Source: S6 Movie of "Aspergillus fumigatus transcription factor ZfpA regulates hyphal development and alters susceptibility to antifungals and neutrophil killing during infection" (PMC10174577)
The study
The authors work on ZfpA, a C2H2 zinc finger transcription factor of the mould Aspergillus fumigatus. They compare wild-type, zfpA deletion and zfpA overexpression strains in zebrafish larvae, with human neutrophils, and in antifungal drugs.

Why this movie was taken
It is one of three matching movies (wild type, deletion, overexpression) of germlings in caspofungin, an echinocandin drug that depletes the cell wall polymer β-1,3-glucan. This one shows the zfpA deletion strain (CEA10 background, judging by its RFP) in 1 µg/ml caspofungin. No host cells are mentioned. Single panel: a grey transmitted-light image with magenta overlaid. The magenta is taken to be the RFP that the fungus expresses in its cytoplasm; the caption does not name the colour. Images were acquired every 5 min; the printed clock runs from min 000 to min 460 (93 frames). Scale bar 50 µm. The microscope used for this movie is not clearly stated.

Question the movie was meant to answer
What happens to a germling lacking zfpA, in its shape, growth and RFP signal, over several hours in caspofungin?

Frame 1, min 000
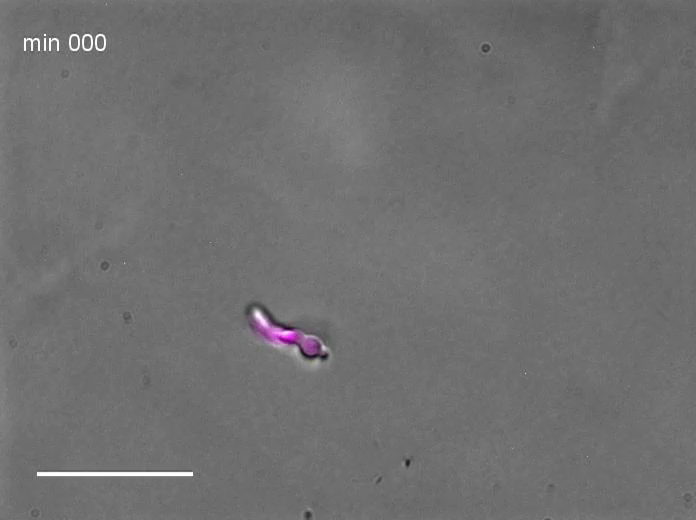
This germling is a single young *A. fumigatus* cell that has left dormancy: the swollen conidium, the round body at one end, has sent out one germ tube about 20-25 µm long. A germ tube normally extends only at its apex, where vesicles deliver membrane and wall-building enzymes, including the β-1,3-glucan synthase Fks1, the target of caspofungin. Turgor pushes on the new, still soft wall, while crosslinked glucan and chitin stiffen the wall behind it. With less glucan, the tip should become the weak point, and fungi commonly compensate by making more chitin. The experiment asks how well a germling copes when it lacks ZfpA, a transcription factor that may help to set that response.

At the start the cell looks intact. RFP fills both the conidium and the tube, so the plasma membrane is still holding in cytoplasmic protein. The signal is uneven, brightest in the tube near the conidium and weak toward the far tip, perhaps because vacuoles exclude it or the tip lies out of focus. The tube has a smooth outline, with no bulge or burst. A tiny knob on the far side of the conidium could be a second germ tube emerging or attached material. How long the drug has been present is not stated.

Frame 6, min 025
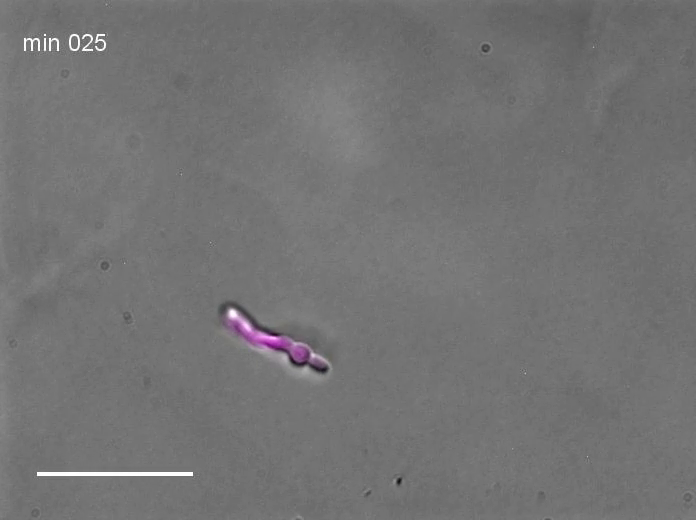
The germling is now growing from two poles: the knob noted earlier has proved to be a second germ tube, not attached material, extending opposite the first. It lengthened steadily to about 8 µm beyond the conidium, while the older tube gained roughly 5 µm, so each tip advanced about 0.2 µm/min. A second germ tube opposite the first is common in *Aspergillus* germlings, so the pattern by itself does not show drug stress. Establishing it requires a second polarity site, where actin and vesicle delivery probably concentrate new wall synthesis.

Both tubes keep narrow, smooth outlines, so wall assembly still withstands turgor at both tips despite loss of ZfpA and exposure to caspofungin. Glucan may not yet be sufficiently depleted, or chitin may be compensating; neither is measured here. RFP remains in the conidium and older tube, where it has become more even, and faintly enters the new tube, so there is no sign of lysis.

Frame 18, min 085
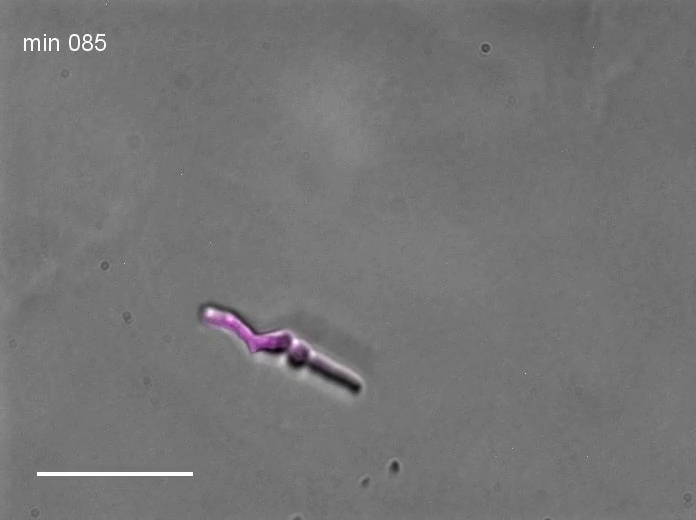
The germling keeps extending at both poles, but its older tube is now changing shape behind the tip. The second tube grows steadily to about 20 µm beyond the conidium, still near 0.2 µm/min, so its apex keeps building wall that withstands turgor. The older apex advanced mainly before about min 055 and then slowed.

From about min 075 the older tube bends more sharply partway along, and by min 085 a small pointed, RFP-containing projection stands out at the bend. It could be an emerging lateral branch, meaning a new polarity site behind the apex, or weakened wall yielding to turgor. Echinocandins are known to provoke abnormal branching, but one such projection does not separate these options.

RFP stays strong in the older tube but dims in the conidium and remains faint in the new tube. Vacuoles, limited cytoplasmic exchange or tilt out of focus could explain this. No abrupt loss of RFP or collapse indicates lysis.

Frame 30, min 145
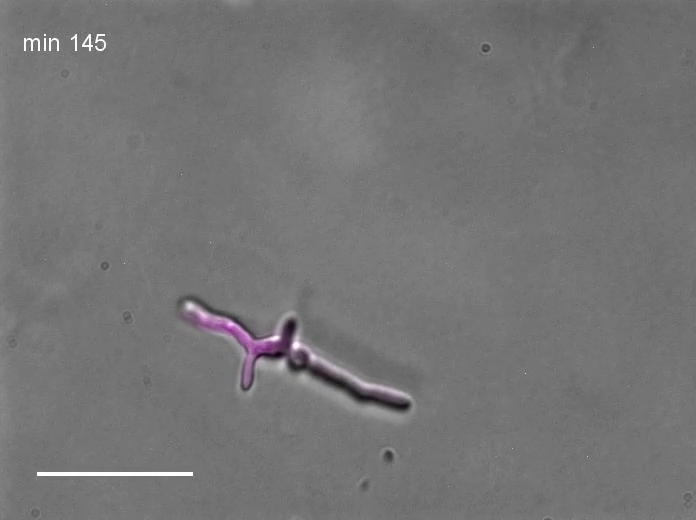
The germling is now branching: it has gone from two growing tips to four, while each new process keeps a tubular shape. The projection at the bend proved to be a true lateral branch, lengthening steadily at about 0.2 µm/min to roughly 12 µm. That sustained, narrow outgrowth favours a new polarity site over wall simply yielding to turgor. A second branch emerges from the older tube beside the conidium from about min 105 and reaches roughly 8-9 µm.

The second germ tube gains about 17 µm, slightly faster than before, and veers gently from about min 115 without stopping. The older apex resumes slow extension after pausing until about min 095. Branching close behind a slow apex may reflect echinocandin stress redirecting secretion, but normal hyphae also branch.

RFP enters the bend branch, showing cytoplasmic continuity. The conidium's RFP is now faint; the focus has drifted gradually since the start, so this need not mean that the conidium has lost cytoplasm or vacuolated. The tubes retain RFP, and no tip swells or bursts, so glucan loss has not yet caused visible lysis.

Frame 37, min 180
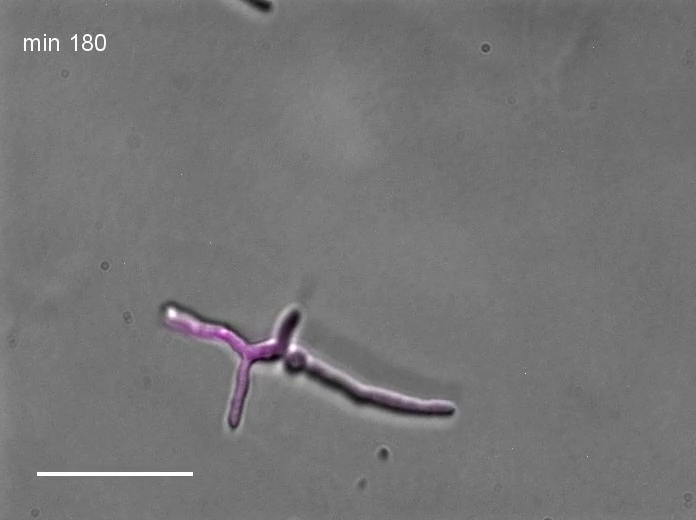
The germling is speeding up and putting most of its growth into two of its four tips. The second germ tube gains about 14-15 µm, roughly 0.4 µm/min compared with about 0.3 before, and the bend branch nearly doubles to about 23 µm. The older apex creeps forward by only about 4 µm, and the branch beside the conidium gains perhaps 2 µm, although tilt out of focus could hide some of its growth. The tips probably compete for secretory vesicles, with the newer bend branch now drawing more than the older apex.

The fast tips stay narrow and tapered, so new wall is still being set quickly enough to contain turgor without ZfpA. Faster extension argues against progressive tip failure so far; glucan and chitin remain unmeasured. RFP extends along the bend branch and remains faint in the second tube, with no sudden loss. What looks like a neighbouring hypha also advances into the field, suggesting growth in the drug is not unique to this germling.

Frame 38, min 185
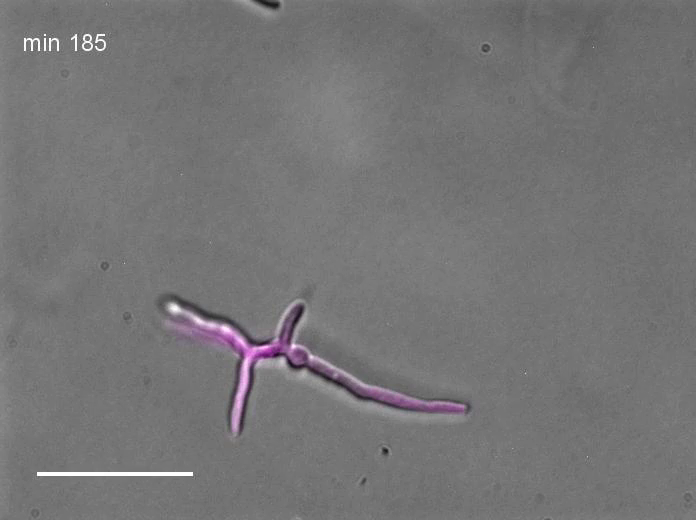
The germling still holds cytoplasm in all its compartments and keeps extending at its two dominant tips. RFP now shows clearly in the conidium, along the whole second germ tube and in the bend branch. Such a simultaneous rise within 5 min is too fast for new protein synthesis and coincides with a focus shift, so these parts probably held RFP all along.

Relative to the conidium, the second tube gains about 3 µm and the bend branch a similar amount. Both remain narrow, so their apical walls still contain turgor without ZfpA, although refocusing makes a real acceleration uncertain. The older apex shows no clear advance.

RFP lies slightly beside the older tube's outline, but it follows the tube's course rather than spreading outward. Tilt or movement between exposures explains this better than leakage, and no tip has collapsed.

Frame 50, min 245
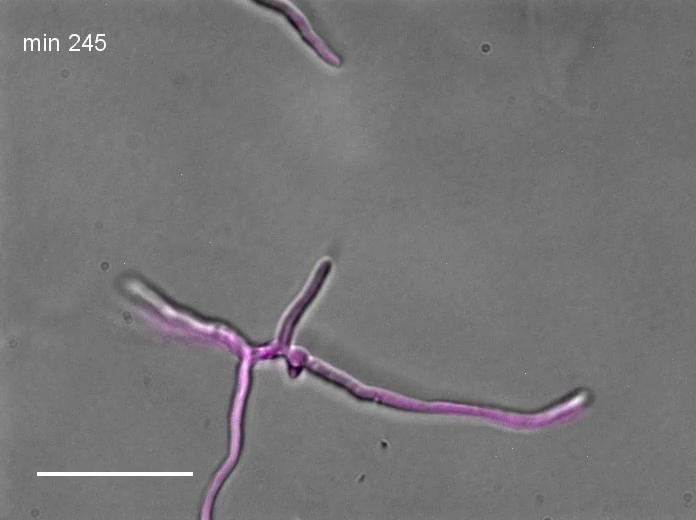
The germling is expanding its whole growth capacity, as all four established tips now extend together and a fifth outgrowth is starting. The second germ tube gains about 40 µm, near 0.7 µm/min, and the bend branch at least 28 µm before leaving the field. The older apex and the branch beside the conidium, both slow before, each add roughly 14-16 µm. That weakens my idea of tips competing for a fixed vesicle supply; a larger cytoplasm probably now feeds more tips.

From about min 215 a short projection emerges from the conidium and reaches perhaps 5 µm, probably a third germ tube, though a local wall bulge is not excluded. The second tube's apex turns from about min 225 without slowing.

The leading tubes stay narrow and filled with RFP, so their walls contain turgor even at this speed. The neighbouring hypha also carries RFP and gains about 25 µm. At this dose, losing ZfpA has not stopped growth or caused visible lysis.

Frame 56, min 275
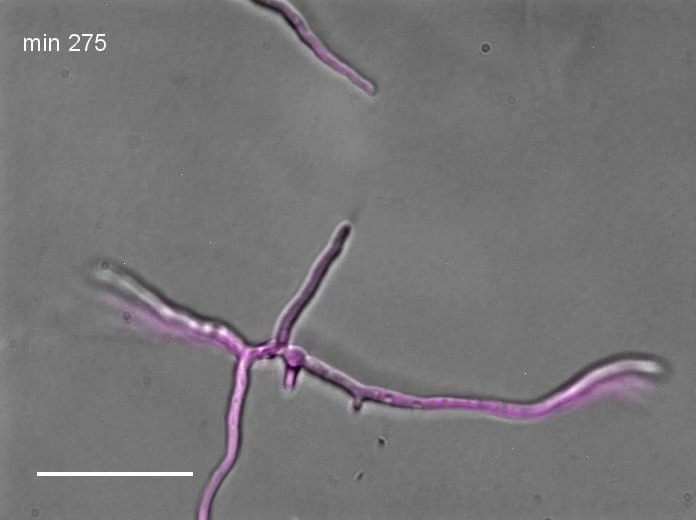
The germling is now maturing behind its tips while still growing at them. The projection from the conidium has become a third germ tube: it lengthens to about 8 µm with parallel walls and RFP inside, which argues against the wall bulge I left open. A new lateral branch appears on the second germ tube from about min 265, roughly 20 µm from the conidium and far behind the apex, and reaches about 4 µm.

Small rounded spots that exclude RFP, probably vacuoles, now sit on both sides of the new branch site; the first of them could be made out between conidium and bend from about min 205. Older hyphal compartments commonly vacuolate as cytoplasm moves toward the tips, so this need not mean drug injury.

The second tube's apex gains about 25 µm, near 0.9 µm/min, while turning again. The older apex and the branch beside the conidium each add about 11-13 µm. RFP looks blurred and offset beside the leading apex, but the tip keeps advancing at full width, which favours tilt out of focus over leakage. Wall assembly without ZfpA still matches turgor here.

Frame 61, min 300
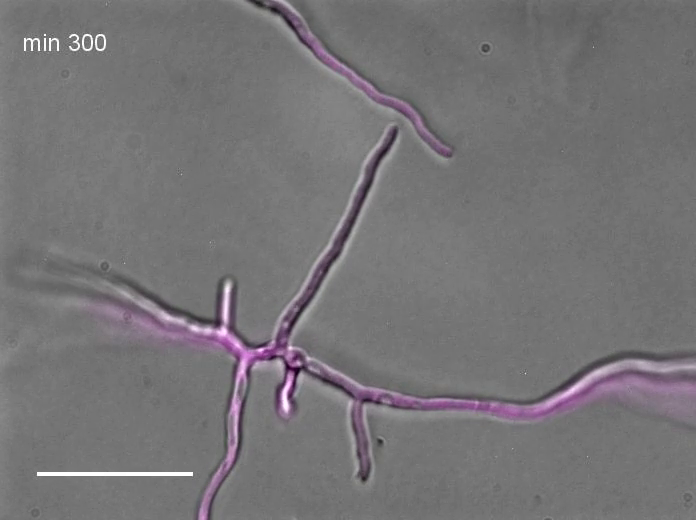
The colony is filling in from behind, with new branches from older compartments, and all its visible tips keep extending. Between min 280 and 285 every measurable tip, including the neighbour's, jumps about seven times its usual step. A real burst would hardly synchronise separate hyphae, so an unrecorded pause is likelier, and I would not take growth rates across that step.

From min 285, the branch beside the conidium and the neighbour each advance about 0.7 µm/min. A new lateral branch on the older tube, already about 12 µm at min 285, reaches 16-17 µm, and the second tube's lateral branch reaches about 26 µm. The third germ tube stays short, curves and slows, with a slightly rounded tip; focus or weak local wall could explain that shape.

Elongated RFP-free bodies now occupy the bend branch near its base, and the conidium is clearing centrally, consistent with vacuolation of older compartments. RFP is retained and nothing collapses, so walls lacking ZfpA still hold.

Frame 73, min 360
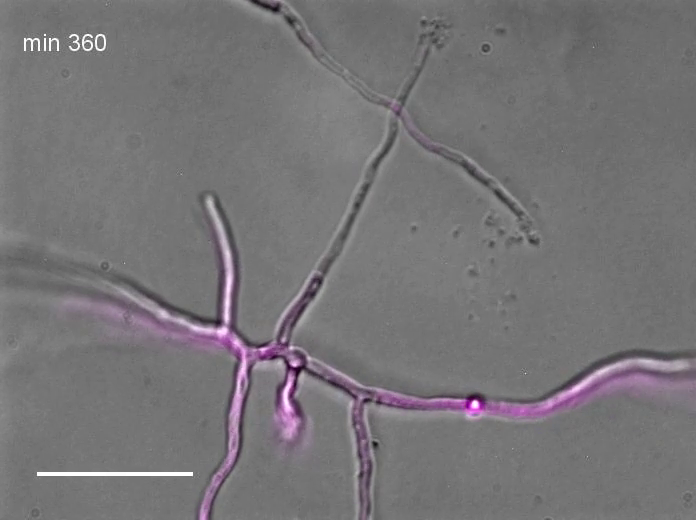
Lysis has begun: the branch beside the conidium and the neighbouring hypha both rupture at their apices within the same 5 min, between min 350 and 355. Until then each tip advanced steadily at about 0.8 µm/min, with no visible swelling, so my earlier view that the walls were holding did not foresee this. Probably the newest, glucan-poor apical wall gave way under turgor. Granular contents lie outside both tips, and the shafts remain as thin ghosts with little RFP. The hyphae crossed around min 310 and kept growing; debris at each tip suggests two ruptures rather than one draining the other, although a shared disturbance could have triggered both.

Damage in the branch stops abruptly about 25 µm from its base, where RFP persists, and the neighbour likewise keeps a filled segment near the edge of the field. This fits septa plugged by Woronin bodies, as known in *A. fumigatus* (PMC5345055), though neither is resolved.

The rest survives: the older tube's lateral branch gains nearly 30 µm. From about min 340 a round, RFP-rich outgrowth brightens on the second tube, either a branch seen end-on or a wall bulge.

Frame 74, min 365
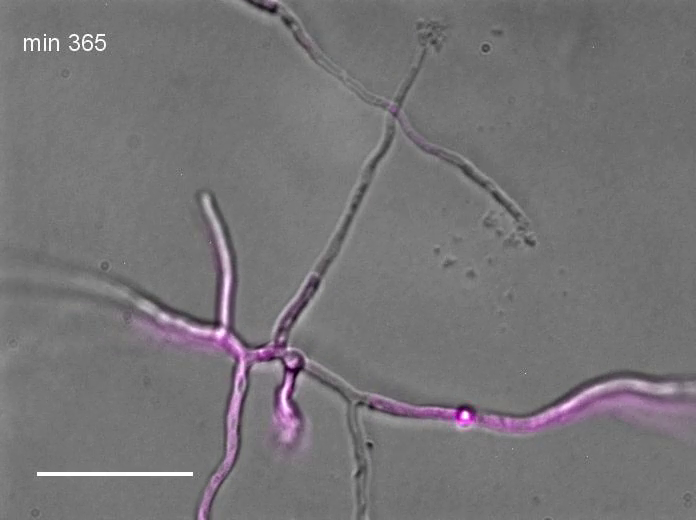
Lysis is spreading compartment by compartment. Within 5 min the second germ tube loses nearly all RFP between the conidium and its lateral branch, and so does that branch, while the conidium and the tube just beyond the junction stay filled. Such sharp limits on both sides, with no matching loss next door, support my septum idea: one compartment emptied while plugged septal pores probably protected its neighbours. The rupture is not visible; the branch's apex, beyond the field, is the likeliest site.

The emptied branch looks thinner, and the surviving distal tube shifts by about 4-5 µm, as would happen if turgor collapsed and the hypha recoiled. The round outgrowth moves with the tube, so it is attached to it, and still holds RFP.

The older tube also loses RFP beyond about 30 µm from its lateral branch's base, probably a further lysed compartment, though that stretch is out of focus. The older tube's lateral branch keeps RFP but barely lengthens. Surviving here seems to depend on isolating damage, as walls without ZfpA fail at several sites.

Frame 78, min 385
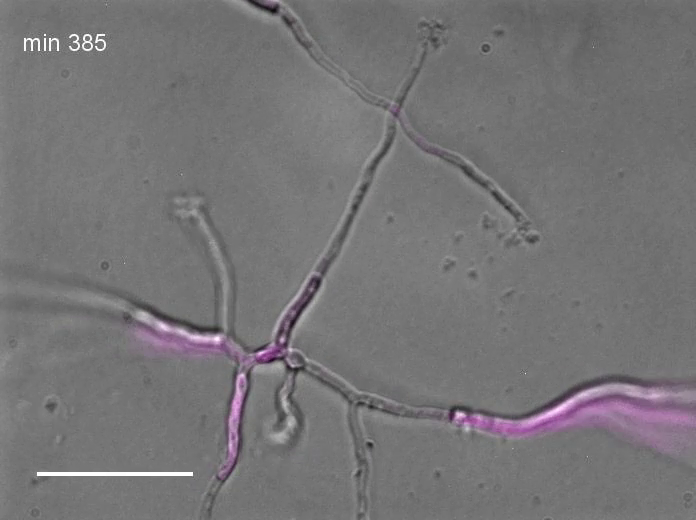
Lysis is now removing the germling's compartments one or two at a time. By min 370 the older tube's lateral branch has burst at its apex, leaving granular contents at the tip, and RFP is gone from the whole branch and from the short stretch of older tube leading to the bend. In the same 5 min the outer part of the bend branch, beyond about 35 µm, also empties; its inner part, lying between these two losses, stays filled. Between min 375 and 380 the second tube loses most of its RFP over the roughly 30 µm from its branch junction to the round outgrowth, which collapses and leaves debris beside it. That points to the outgrowth as the rupture site and makes a weak-walled bud or bulge likelier. Between min 380 and 385 the conidium and third germ tube empty together, so they shared one compartment.

Each loss stops sharply. RFP persists in the stump beside the conidium, the inner bend branch, the outer second tube and a roughly 30 µm stretch of older tube beyond its dead lateral branch, which further supports plugged septa. The staggered timing suggests that each compartment reaches its own failure point, probably when glucan-poor wall yields to turgor. Isolation delays death here but does not repair the walls.

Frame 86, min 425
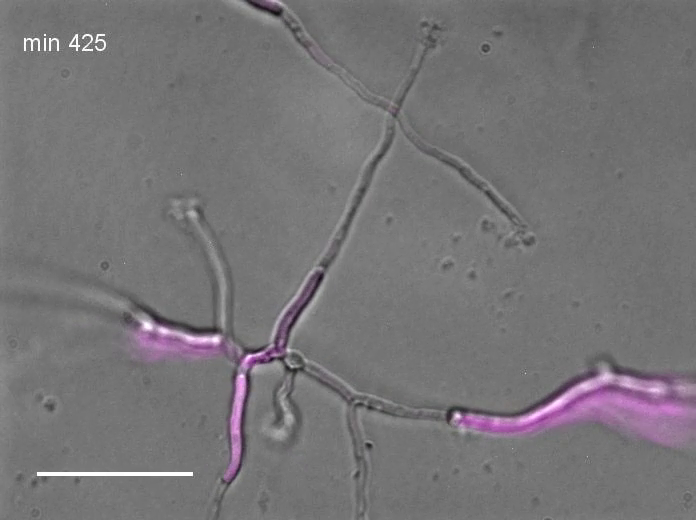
The surviving compartments have stabilised, and one is starting to grow again. No further compartment in view lyses over these 40 min: the stump beside the conidium, the inner bend branch, the outer second tube and the isolated stretch of older tube all keep RFP up to sharp ends, as expected if plugged septa now bear their turgor. In all four the RFP signal rises steadily, by roughly 1.3 to 1.7 times, so they are probably still making protein, though focus may add to the rise.

Inside the stump and inner bend branch, the RFP-free bodies fade and RFP becomes more even, probably because vacuoles shrink, fragment or move. Between min 420 and 425 the stump's RFP advances about 3 µm into the dead bend junction and stops short of the inner bend branch, leaving a narrow RFP-poor gap. A septum bulging into the empty neighbour or the start of regrowth through it could do this. The bend branch straightens slightly, perhaps as turgor recovers after its neighbours collapsed.

From about min 410 the outer second tube pushes out a projection at its bend, reaching roughly 4-5 µm by min 425. It may be a new branch replacing lost tips, or another weak bulge like the earlier round outgrowth. My remark that isolation only delays death was premature: isolated compartments remain viable enough to reorganise without ZfpA, although their wall repair is still unproven.

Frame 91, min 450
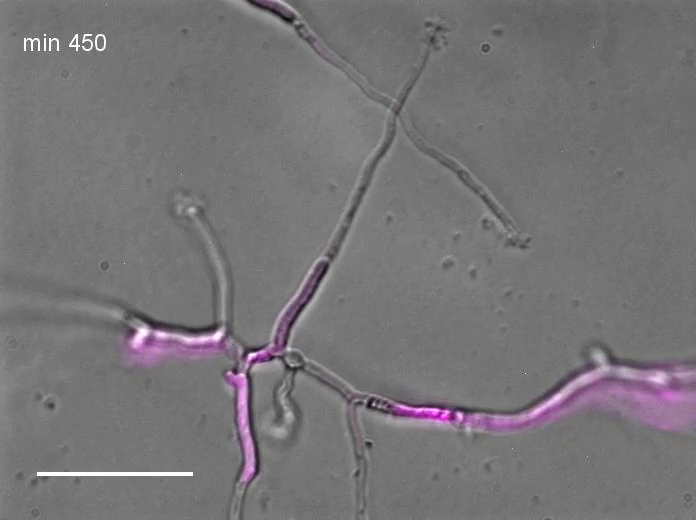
One internal seal has probably failed, while the surviving compartments begin to branch again. At the collapsed round outgrowth, RFP from the outer second tube first creeps only a few micrometres inward up to about min 440. Then, between min 445 and 450, it occupies about 20 µm of the emptied second tube, led by roughly 8 µm of dark, granular bodies, while the adjoining outer tube loses about 40% of its RFP. Filling this fast, with matching loss next door, looks like turgor driving cytoplasm and organelles through a breached septum, a dislodged plug or a newly regrown tip that burst. RFP stops before the branch junction, perhaps at another barrier. My note that the septa were bearing turgor no longer holds for this one.

Slow regrowth inside dead hyphae, known in *A. fumigatus* under caspofungin (PMC12884456), probably occurs in the neighbour: its filled end moves about 4 µm down its own dead shaft, near 0.1 µm/min, with granules ahead of it.

The outer tube's projection lengthens to about 8 µm and stays narrow, favouring a branch over a bulge. From about min 430 the older tube's surviving stretch also puts out an RFP-filled side projection at its far end, and from about min 435 the inner bend branch a bud near its base, roughly 3 µm long. These compartments can still polarise without ZfpA.

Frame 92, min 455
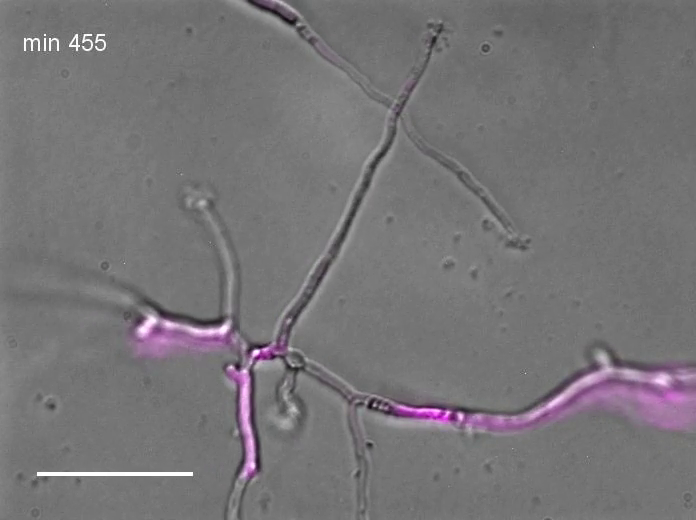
A second seal has failed: the stump beside the conidium has emptied outward into its own dead shaft. Its roughly 30 µm of RFP is almost gone within 5 min, while the shaft beyond turns dark and granular and faint RFP patches lie toward the ruptured apex, 60 µm or more past the old boundary. Travel at 12 µm/min or more is far too fast for regrowth, so turgor probably burst the septum or its plug and drove cytoplasm through the open end.

RFP persists only at the stump's base and in the bright, patchy junction. The inner bend branch stays full behind its narrow RFP-poor gap, so a barrier there probably still holds. Its bud lengthens slightly, and at its opposite end, next to the dead outer part, a second pointed RFP-filled bulge now stands out to one side, either another branch starting or weak wall yielding.

In the second tube, the RFP that invaded at min 450 has not advanced, which supports another barrier there. Without ZfpA, survival still depends on seals that can fail late.

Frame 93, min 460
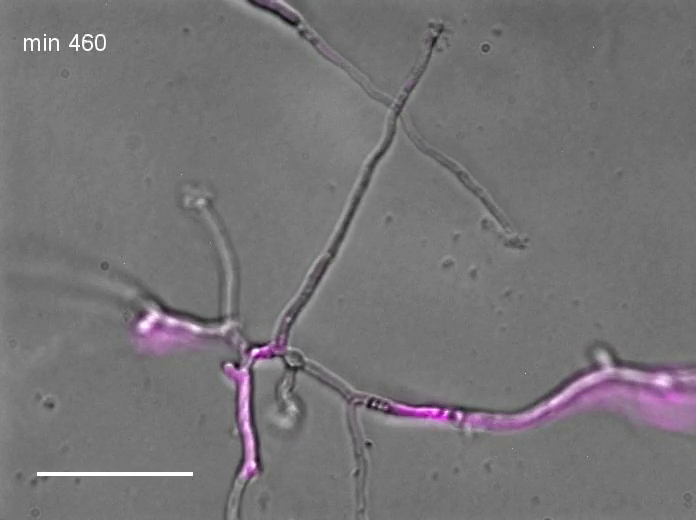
A third boundary is probably failing, in the surviving stretch of older tube next to its dead lateral branch. RFP drops by about three quarters over roughly 10-12 µm at the end nearest the branch base, leaving a pale swollen outline there, while the far end and its side projection stay filled. The far end does not brighten and the stretch as a whole loses about a quarter of its RFP, which favours leakage past a weakened septum over cytoplasm simply withdrawing. However, no RFP appears in the dead neighbour, where it may be too diluted to show, and a focus change is not excluded.

Elsewhere little changes. The faint RFP near the apex of the shaft that emptied at min 455 fades further, as leaking contents would. The inner bend branch and its outgrowths, and the outer second tube, keep RFP; the invading RFP has not advanced. The neighbour's filled end has still moved a little farther down its dead shaft.

By the end, this germling lacking ZfpA has grown and branched for hours in caspofungin, then lost most of its compartments to lysis. A few remain alive and budding. Comparison with wild type is needed to attribute this to ZfpA.

